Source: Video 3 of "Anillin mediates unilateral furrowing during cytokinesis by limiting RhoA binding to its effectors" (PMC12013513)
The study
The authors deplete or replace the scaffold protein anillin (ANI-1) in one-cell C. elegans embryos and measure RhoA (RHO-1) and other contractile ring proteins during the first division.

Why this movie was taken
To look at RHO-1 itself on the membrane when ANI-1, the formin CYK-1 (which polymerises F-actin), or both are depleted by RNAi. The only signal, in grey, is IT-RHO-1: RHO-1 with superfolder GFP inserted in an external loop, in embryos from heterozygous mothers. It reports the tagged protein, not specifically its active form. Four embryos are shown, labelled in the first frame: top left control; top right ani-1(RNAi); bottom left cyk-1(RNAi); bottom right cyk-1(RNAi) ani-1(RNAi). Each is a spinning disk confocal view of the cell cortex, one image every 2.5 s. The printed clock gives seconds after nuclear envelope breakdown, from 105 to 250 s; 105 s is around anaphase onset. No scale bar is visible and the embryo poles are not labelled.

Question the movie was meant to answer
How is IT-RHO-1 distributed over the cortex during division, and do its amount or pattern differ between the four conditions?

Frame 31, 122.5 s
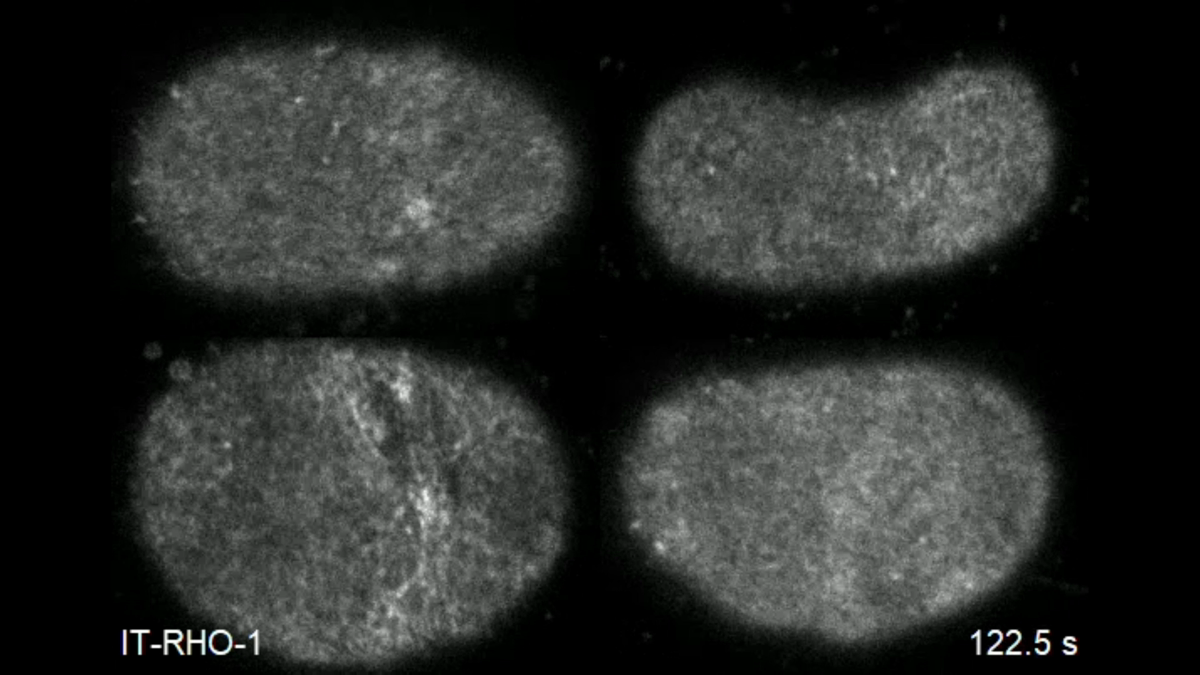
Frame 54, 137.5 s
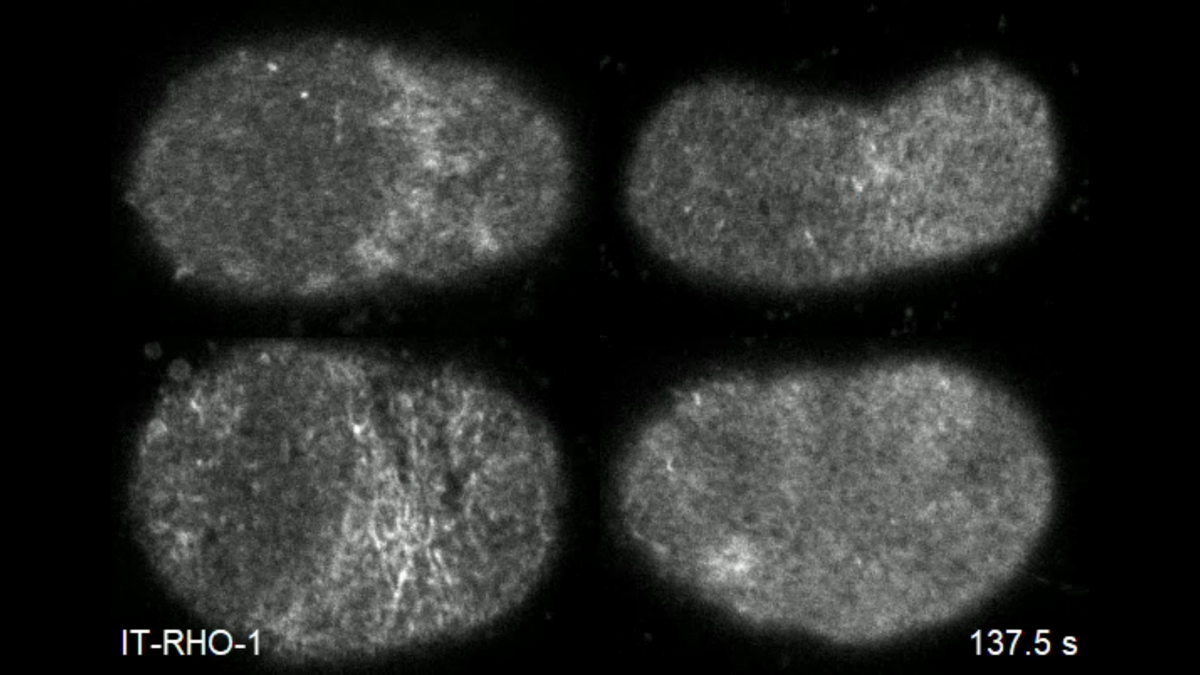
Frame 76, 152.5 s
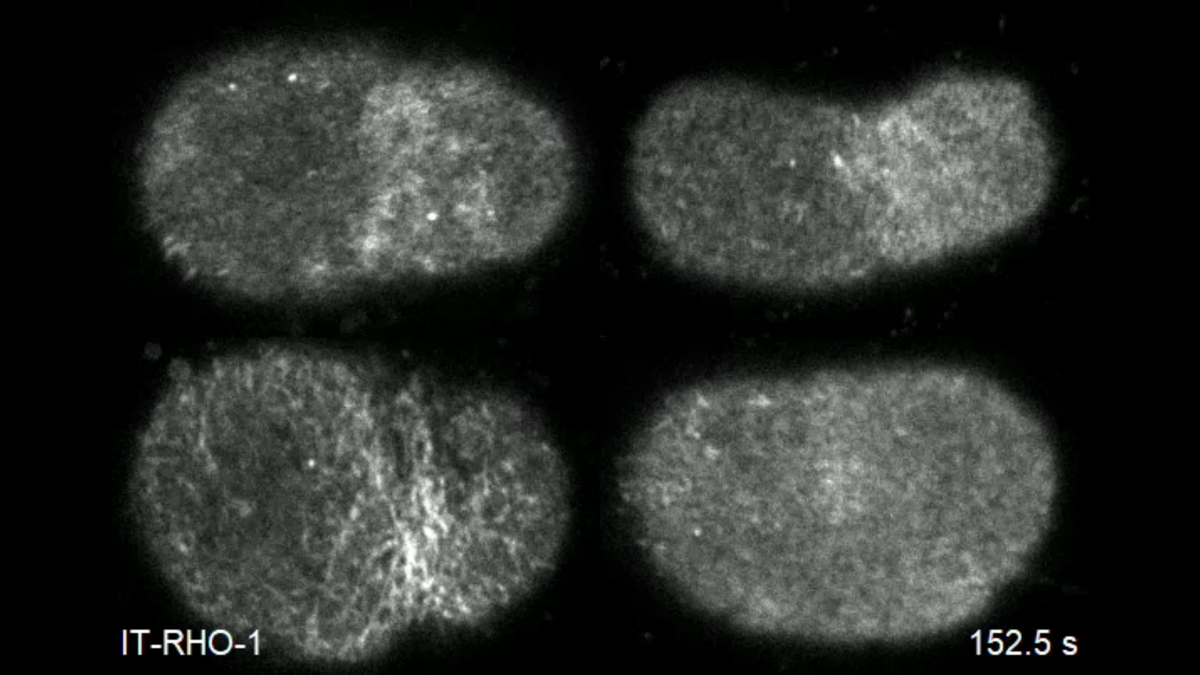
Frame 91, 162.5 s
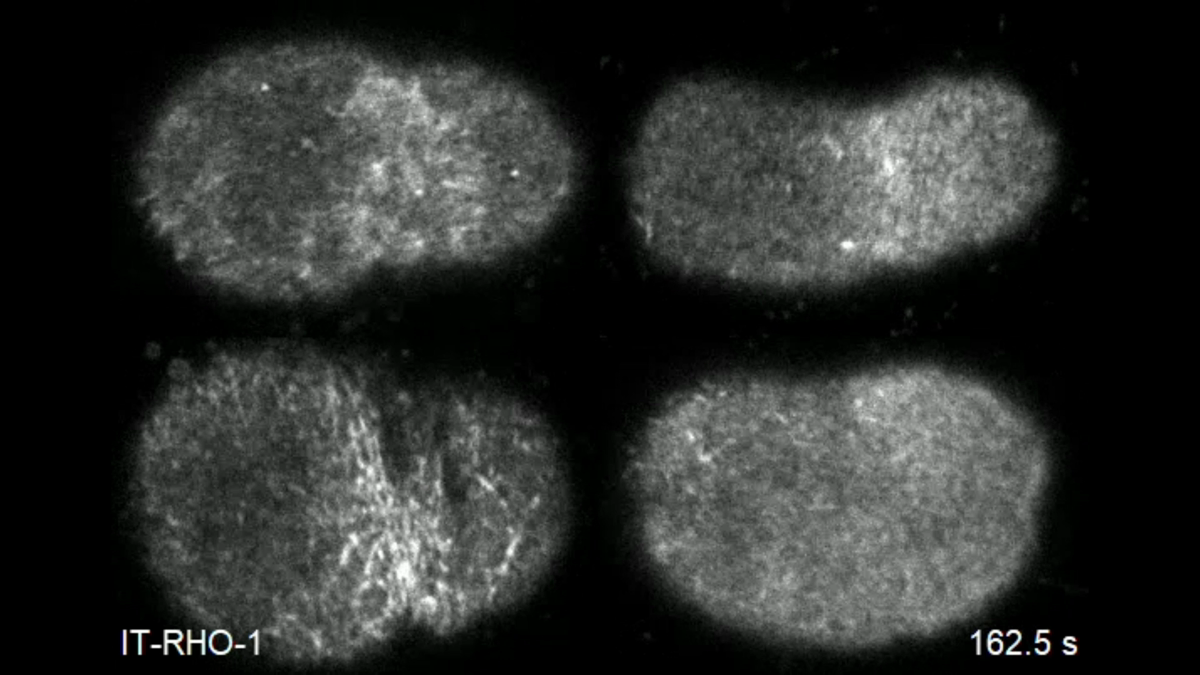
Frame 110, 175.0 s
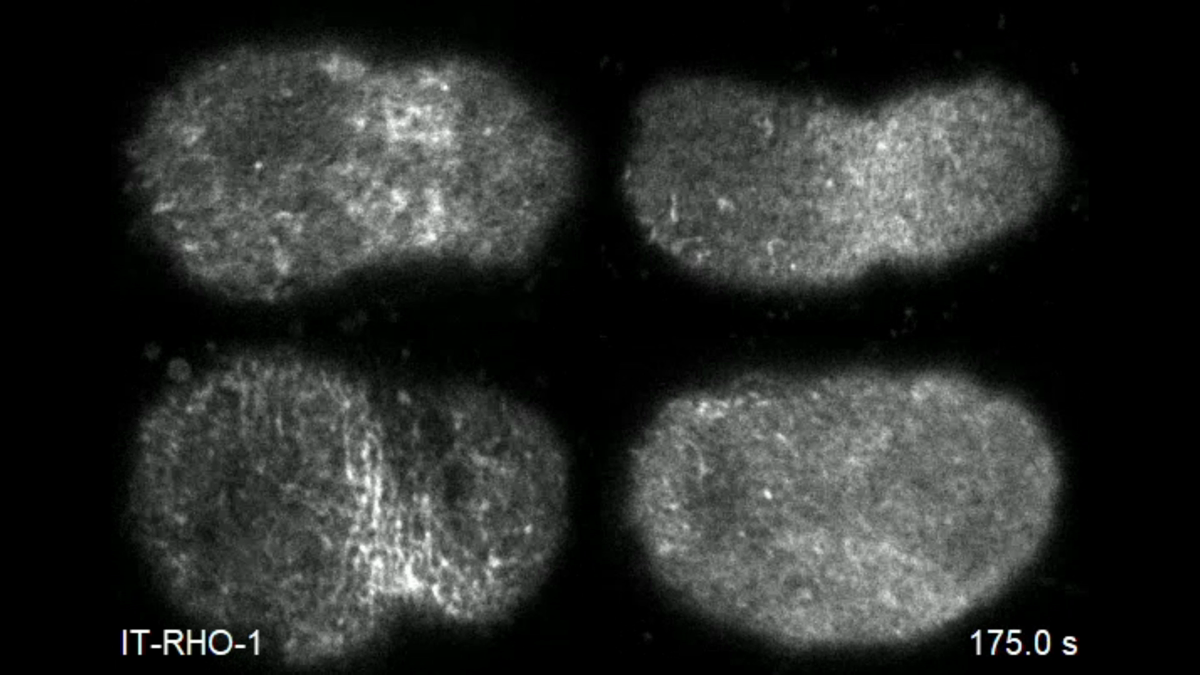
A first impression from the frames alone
Without CYK-1, RHO-1 itself assembles into long-lived strands that need ANI-1. Seen: after CYK-1 depletion, RHO-1 resolves into a mesh of thin strands across both halves. The strands converge, align along the equator and persist to 250 s. They are absent from the double depletion and only weakly hinted at in the control. Established: in insect cells with F-actin disrupted, anillin and septins form Rho-dependent filamentous structures at the membrane. Inference: these strands may be the same kind of assembly, with the GTPase retained inside it, so ANI-1 with septins could act as a two-dimensional scaffold that concentrates and stores RHO-1 when formin-made actin no longer competes or disperses it. Folded membrane may add brightness, but folds alone do not explain why ANI-1 is needed.

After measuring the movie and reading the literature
Anillin organises Rho into strands without formin
When a worm embryo lacks the actin-building protein CYK-1, the division switch protein RHO-1 shows up in strands at the division site that are fewer without anillin, as the source paper itself reports, but the strands keep rearranging and nothing shows that they store RHO-1.

What cannot be tested comes first. The movie has one channel and one embryo per condition, and no other movie of the paper uses cyk-1(RNAi). Tethering, the GTP state of RHO-1, septins and membrane folding are therefore not separable here.

In the one embryo depleted of the formin CYK-1, tagged RHO-1 leaves its diffuse zone and forms bright strands at the division plane, beginning at about 110-112 s and continuing to 250 s. Ridge-like signal covers 9-14% of the equator from 135 s, against 0.2-2.6% in the one double-depleted embryo. Long strands reach 3-4 per 10,000 pixels against almost none, and exceed a phase-scrambled version of the same image. They align around the embryo, most strongly at 165 s among sampled times.

Three parts of the description are too broad. Strands are not absent without ANI-1: short curved ones appear late in the anterior of all four embryos at similar density. They resemble the RHO-1-bearing filopodia known in this zygote, whose brightness reflects membrane shape; that identity is inferred. The mesh 'across both halves' is clear only in the posterior, and only for part of the movie. And the array lasts, but its pieces change: patches lose resemblance over about 10 s while a frozen image with noise stays above 0.9. Deformation contributes, so this is not molecular exchange.

The core result is the paper's own. Its section heading and Figure 3 title state it, and it counts about 7 linear structures per cyk-1 embryo against 3 in control and 2 in the double, from about 5-6 plotted embryos each. Two double-depleted embryos still have about 4 and 6, so ANI-1 loss reduces strands without abolishing them. Latrunculin A gives ANI-1-dependent RHO-1 structures as well. Rho1 inside anillin-septin structures is also described for fly cells.

'Stores RHO-1' is not supported. Equatorial amounts are unchanged, and bleaching recovery is fast and ANI-1-independent, though not measured in strands. Strands hold about 17% of equatorial signal in this embryo.

My first argument against folding failed. Dark valleys are present from 105 s and grow with the strands, and early strands are denser near them. Folding could be part of the pattern, and ANI-1 may be needed to make folds. I therefore put ANI-1 tethering at about 70% as the main cause and folds alone at about 20%. The finding is real at the equator, already published, and overstated in extent, lifetime and storage.

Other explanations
1. Membrane folds or tubules seen through a membrane protein. Contributes: about 50%. Sole cause: about 20%, raised after a check that went against my first reading. I had argued that strands precede folds. They do not: fine dark valleys cover 2.2% of the cyk-1 equator at 105 s, 4.0% at 120 s and 11.3% at 165 s, rising with bright ridges (3.1, 6.0, 13.0%). From 105 to 145 s ridges are denser within 20 px of a broad valley than farther away (120 s: 6.9 against 3.5%). Valleys between bright lines also score, so the test cannot separate the two. Bright ridge away from broad valleys still exceeds the double (120 s: 3.5 against 0.4%). RHO-1 in fine structures of this zygote was explained by membrane shape (PMC6679585), and fly anillo-septin structures wrap in membrane (PMC7575755). ANI-1 dependence does not exclude folds.
2. Late anterior strands are filopodia: about 65%. They occur in all 4 embryos; filopodia return at cytokinesis and carry RHO-1. Against: combined loss of CYK-1 and ARP-2/3 prevents them. Not tested here.
3. Loss of flow or compression in the double prevents alignment, rather than loss of a scaffold: about 15% as sole cause. That embryo forms no clear furrow. Against: Latrunculin structures still need ANI-1.
4. Embryo choice, focus or scaling: under 5% as sole cause. The metric is locally normalised and the paper counts several embryos; the review file says the control, ani-1 and double embryos in Fig 3A were exchanged in revision to reflect the intensity data better.

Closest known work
PMC12013513 (source, opened): same embryos, same claim, same ANI-1 dependence, counted at 180 s. Left over: alignment, pattern lifetime and the late anterior strands, from one embryo each.
Lebedev et al. 2023, Cell Reports (not found in the open collection; known only through the source paper and review file): ANI-1 in linear structures after CYK-1 depletion or Latrunculin A, with septin dependence.
PMC7575755 (opened), the nearest other opened paper: Rho1, anillin and septins in membrane-wrapped tubular structures in Latrunculin-treated fly S2 cells (citing Hickson and O'Farrell 2008, not available). Same: Rho itself in the anillin assembly. Differs: fly cells, all F-actin disrupted.
PMC6679585 (opened): RHO-1-labelled filopodia in the worm zygote, explained by membrane shape; a likely account of the anterior strands.
PMC8714119 (abstract only): sea urchin myosin, anillin and septin clusters, and a septin filament network.

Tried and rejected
First ridge script failed on a library argument and was rewritten. A first tracker on random patches had a high null and no positive control; it was replaced by one with a frozen-plus-noise control. Whole-embryo frame-to-frame correlation did not separate conditions. The argument that strands precede folds was tested and dropped. Late control and ani-1 equator counts lie beside the closed furrow and were not used as evidence of strands. Septin and fold roles cannot be settled in a single-channel movie.

